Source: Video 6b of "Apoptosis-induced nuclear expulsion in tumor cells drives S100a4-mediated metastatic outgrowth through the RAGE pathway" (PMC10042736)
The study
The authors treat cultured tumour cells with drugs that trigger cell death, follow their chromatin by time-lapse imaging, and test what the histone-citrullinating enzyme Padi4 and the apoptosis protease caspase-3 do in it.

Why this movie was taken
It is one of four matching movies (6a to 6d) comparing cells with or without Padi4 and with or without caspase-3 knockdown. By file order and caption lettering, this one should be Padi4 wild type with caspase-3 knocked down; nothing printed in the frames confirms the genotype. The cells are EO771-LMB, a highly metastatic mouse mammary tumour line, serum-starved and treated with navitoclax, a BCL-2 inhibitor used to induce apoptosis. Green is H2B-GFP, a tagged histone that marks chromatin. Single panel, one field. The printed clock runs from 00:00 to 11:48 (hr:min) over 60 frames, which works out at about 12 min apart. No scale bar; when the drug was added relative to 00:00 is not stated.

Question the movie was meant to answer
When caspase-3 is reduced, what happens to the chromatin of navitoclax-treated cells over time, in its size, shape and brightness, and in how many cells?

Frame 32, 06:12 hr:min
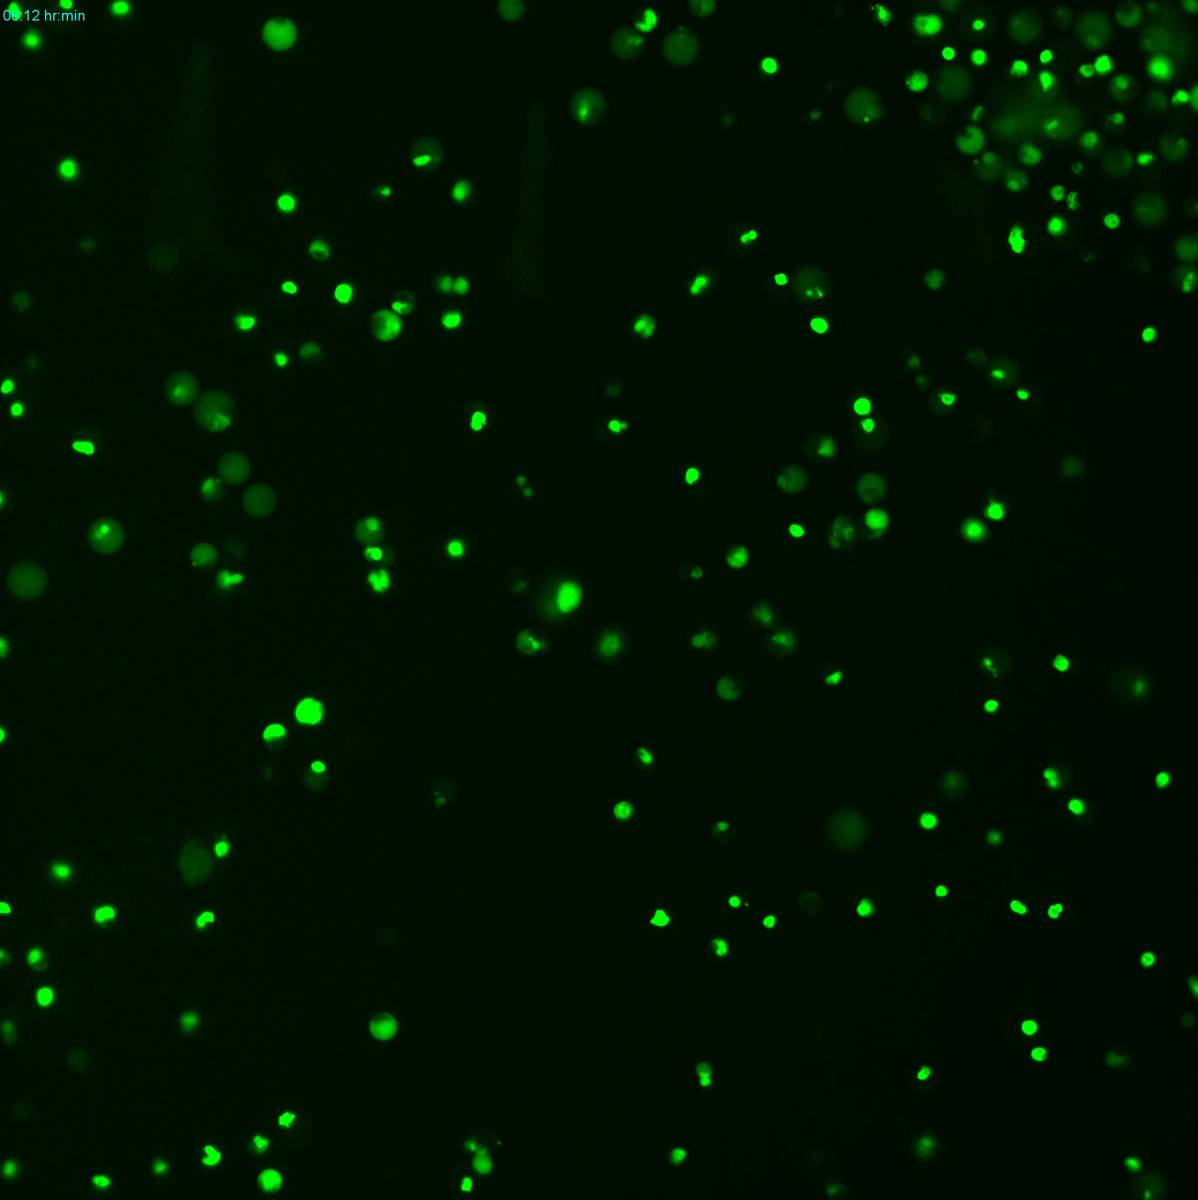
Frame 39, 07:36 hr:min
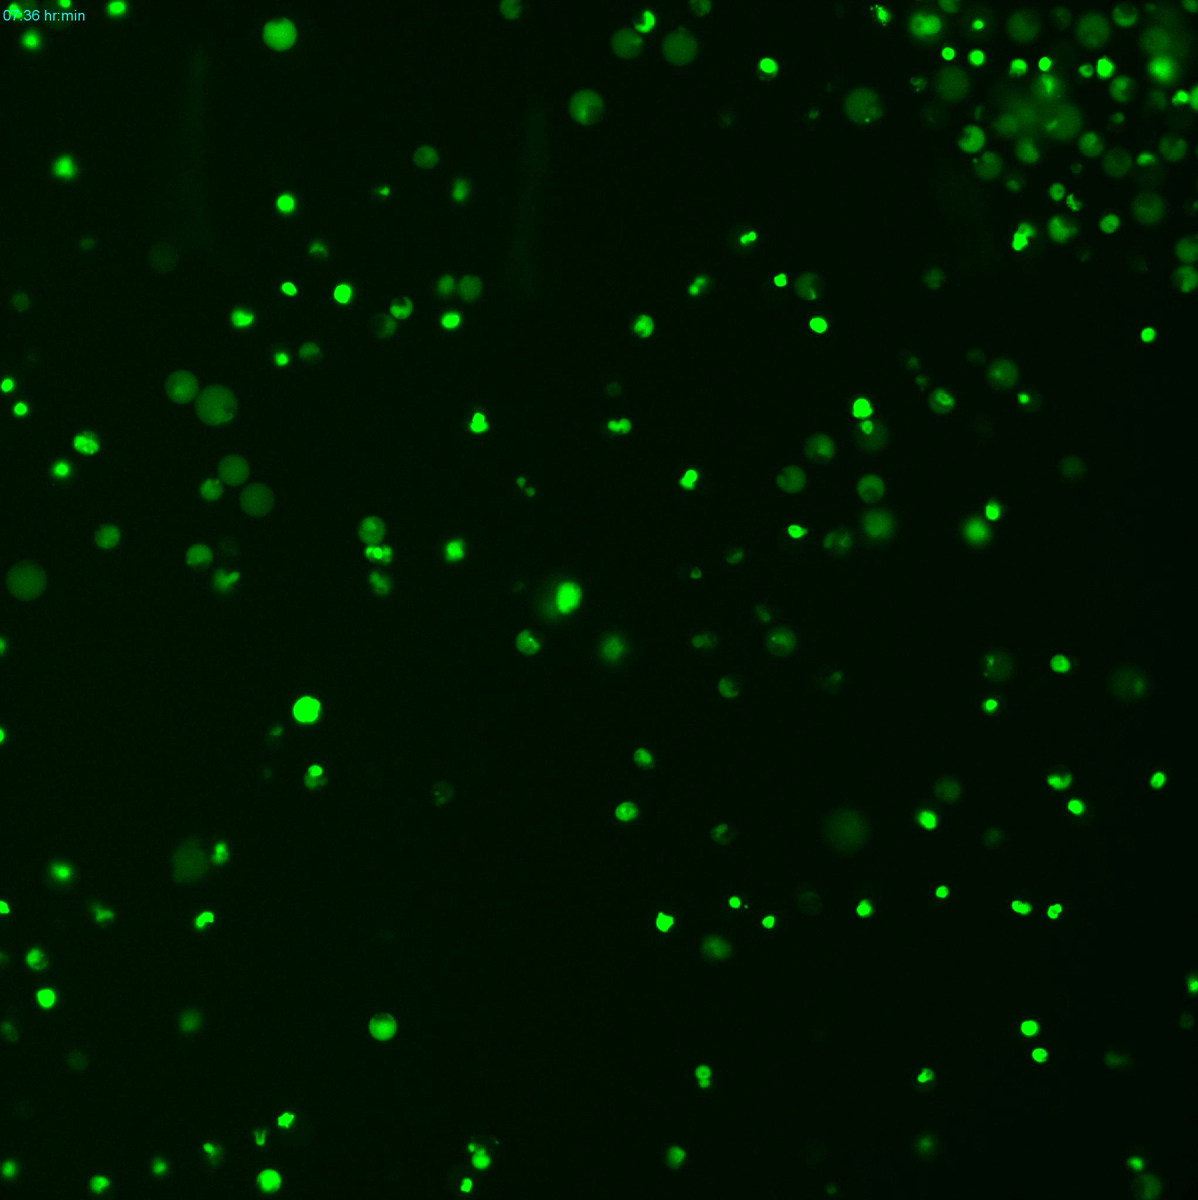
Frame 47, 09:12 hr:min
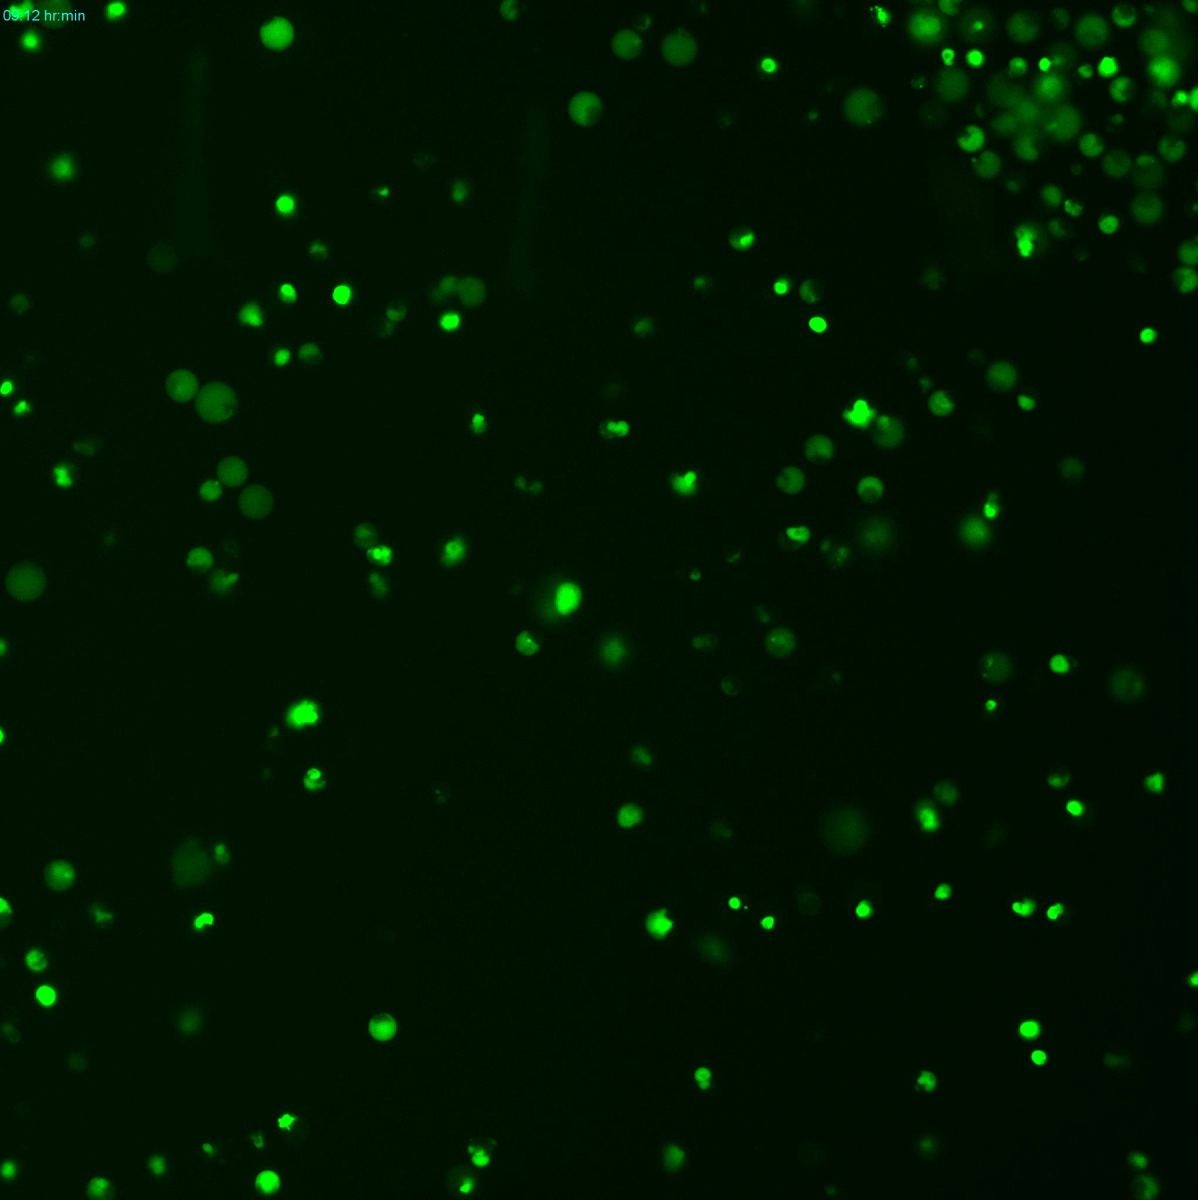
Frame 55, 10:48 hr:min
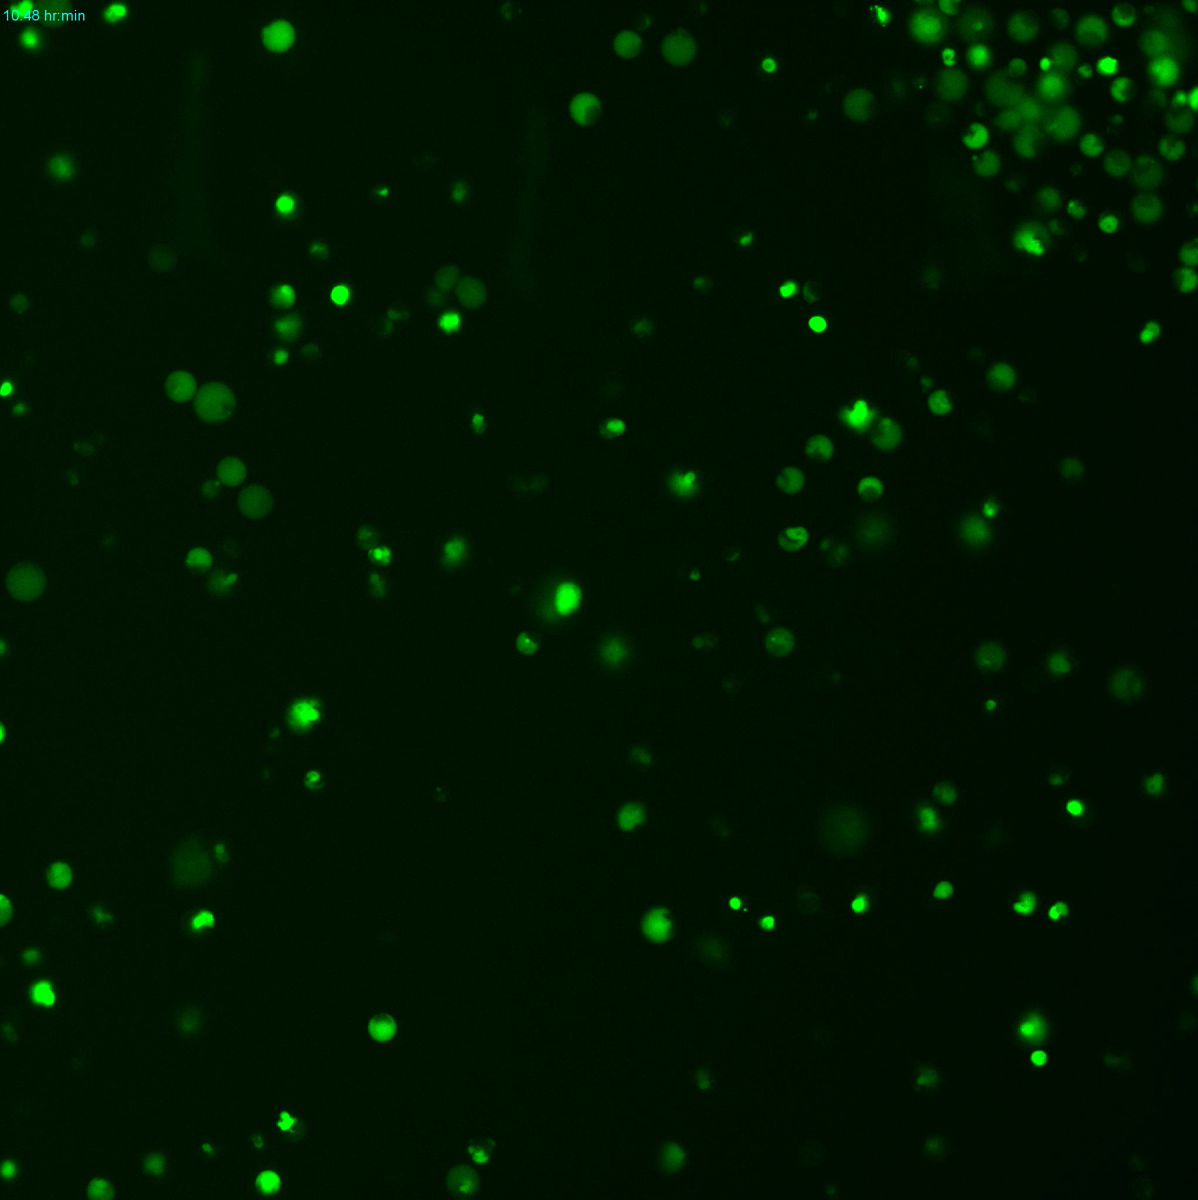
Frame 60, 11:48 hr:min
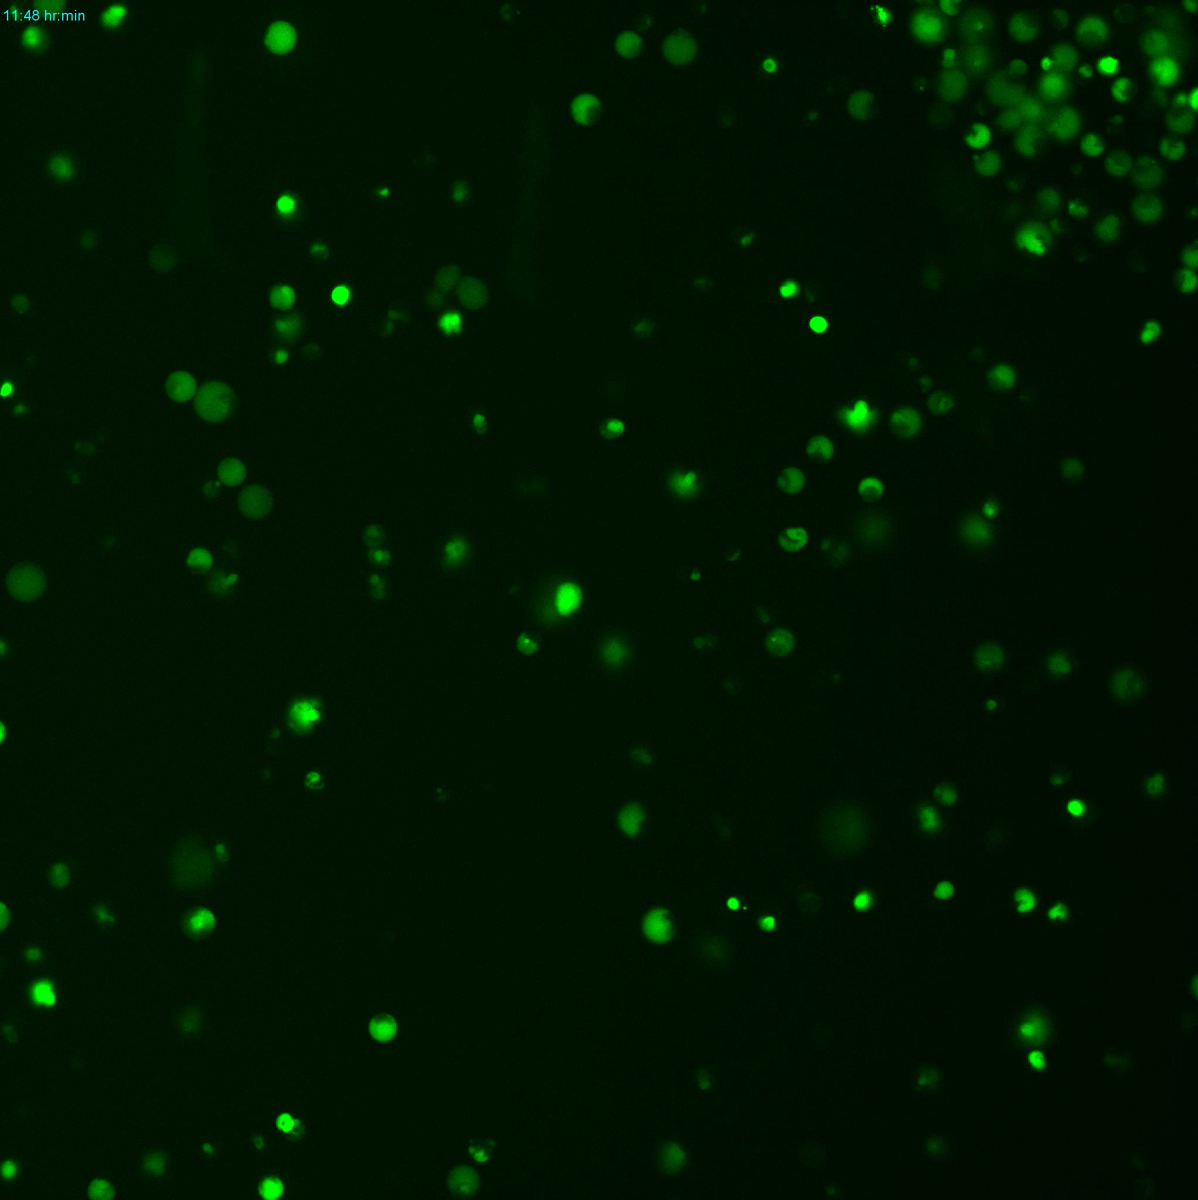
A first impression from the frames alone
Smooth histone-filled discs later acquire a stable dark compartment. The disc above the lobed mass looks nearly even around 07:36, but by about 08:24 its signal forms a bright cap around a dark round area, and that arrangement lasts to 11:48. Dense-group discs show similar persistent notches in nearly fixed orientation. The summary notes dark sectors, but not that one appears inside an already filled disc. Either a growing vacuole or bleb pushes soluble histone aside, or the contrast has inverted: the dark body is the former nucleus, now emptied of histone, sitting in H2B-GFP-filled cytoplasm. The second reading would mean histone leaves while a nuclear body remains, which would be notable. Choosing between them is inference.

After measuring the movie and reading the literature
Dark pockets persist inside histone-filled dying cells
In some dying tumour cells whose tagged histone has spread through the whole cell, a stable pocket poor in histone stands out more as the cell shrinks; in a few it sits where the bright nucleus was, in most it does not, and what it contains is unknown.

What cannot be tested comes first. There is one colour, no depth and no envelope or DNA marker, so what the dark pocket contains is unknown. Its size over time was not measured.

What is seen is simpler. H2B-GFP leaves bright condensed bodies and fills round, cell-sized discs. Some discs hold a stable dark area. In the named disc it is already faint by frames 28-30, about two hours before the reader's date, and keeps its direction to the end.

The boldest claim kept concerns nine hand-picked notched discs. From frame 44 to 60 the radius fell and the bright part rose in 9 of 9, the summed signal was kept in 9 of 9, and dark/bright contrast deepened in 8 of 9. Shrinkage that concentrates histone around a histone-poor region is the plainest account. It is inferred, and extends no further than those discs: over 44 filled discs there is no net darkening, disc 17 goes the other way, and smooth disc 29 also gains contrast as it shrinks. The correlation of shrinkage with contrast is 0.56 here but significant in only 1 of 3 sister movies, and its fixed mask can create it. For the named disc the two measures disagree on whether the dark level falls or rises.

Is the pocket an emptied nucleus? In a few cells, possibly. Disc 3's bright body dims in place and the dark direction flips to that side between frames 32 and 44; disc 48 is similar. Overlap of old nucleus and late dark area is clearly above its rotation null in 5 of 38 discs. As a rule, no: mean overlap 0.08 is below the null 0.12, angles are spread 12/14/12, the three sister movies agree, and the old nuclear site is usually still brighter, with negative correlation in only 10 of 72. In discs 12, 14, 17 and 44 the dark area lies beside the chromatin, which suits a vacuole or other excluded compartment.

Sister movies 6a, 6c and 6d contain discs passing the same loose rule, but it counts edge shading, so no genotype conclusion is drawn.

The paper's figures for this experiment (Fig. 2e, Extended Data 3d), Fig. 1, Extended Data 1-2 and the supplement do not report pockets. Nearest known is PMC4649531, with lamin-bounded nuclei nearly empty of DNA in swollen, then contracting HeLa cells. What is left as new is a live bright-to-dark change in about two cells. H2B-GFP with a DNA dye and lamin would decide it.

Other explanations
Probabilities below answer separate questions and need not sum to 1.
1. Emptied former nucleus. As a general rule: under 10%. In at least a few cells: about 40%. For: overlap of old nucleus with late dark area is at least 0.15 and at least twice its rotation null in 5 of 38 discs (3: 0.59 vs 0.16; 13: 0.36 vs 0.06; 48: 0.19 vs 0.08; 68: 0.22 vs 0.04; 86: 0.19 vs 0.09, the last with a frame-7 reference). In disc 3 the dark direction flips from -106 to about +100 degrees between frames 32 and 44 as the bright body at that edge dims in place. Against: mean overlap 0.08 is below the null 0.12; angles spread 12/14/12; the sister movies 8/10/12, 10/7/8, 15/27/21. Pixel test: old nuclear site usually still brighter, median r 0.58 vs 0.24 under rotation, negative in only 10 of 72. The named disc was not in either automatic set.
2. Vacuole, bleb or other excluded compartment beside the chromatin: about 55% for most notches; unmarked, so untested. For: in discs 12, 14, 17, 44 the dark area lies beside the chromatin by eye. A vacuole that grows after filling stays possible, notably in 14 and 44; pocket growth was not measured.
3. Rotation into view: about 5% in the named disc; not excluded in 13, 17, 18, whose measured direction moves.
4. Overlying cell: under 5% in the named disc, whose pocket is unchanged when the neighbour blurs at frames 37-38; possible in the dense group.
5. Edge shading or focus: unlikely for the round pockets seen by eye, but it inflates the automatic counts and perhaps the ratios.

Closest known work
Nearest: PMC4649531 (passages opened). Dying HeLa cells shrink, swell as DNA is released, then slowly contract; later nuclei are small, deflated, with intact membranes, outlined by lamin A/C and nuclear pores with little DNA, almost all DNA being cytoplasmic. Same: emptied nucleus in a chromatin-filled, contracting cell. Differs: HeLa, amino-acid deprivation or staurosporine, caspase-dependent, with DNA and lamin markers. Left as new: live single-cell H2B-GFP records in which a nuclear site goes from bright to dark, clear in about two discs, unproven as to content.
PMC10042736 (source, opened): reads the spread as chromatin expansion; no pockets in the passages read.
PMC2713420 and PMC7529418 (abstract openings only): caspase-3-dependent nuclear events; nuclear membrane rupture mixing contents.

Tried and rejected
Inversion as a rule: not supported by either population test; these are noisy because cells move and some reference frames are unsuitable, though the overlap measure does find disc 3, which is visible by eye. Neighbour shadow in the named disc: rejected. Drift: rejected. Shrinkage-contrast correlation as proof: withdrawn, because of the fixed mask and because it is significant in only 1 of 3 sister movies. Disc 51 as sole control: withdrawn, since disc 29 behaves otherwise. Genotype effect: cannot be judged with the loose rule. One montage failed and was redone. Excluded from the nine-disc count: 12 and 16 (no frame-44 value), 13 (size jump after frame 52).

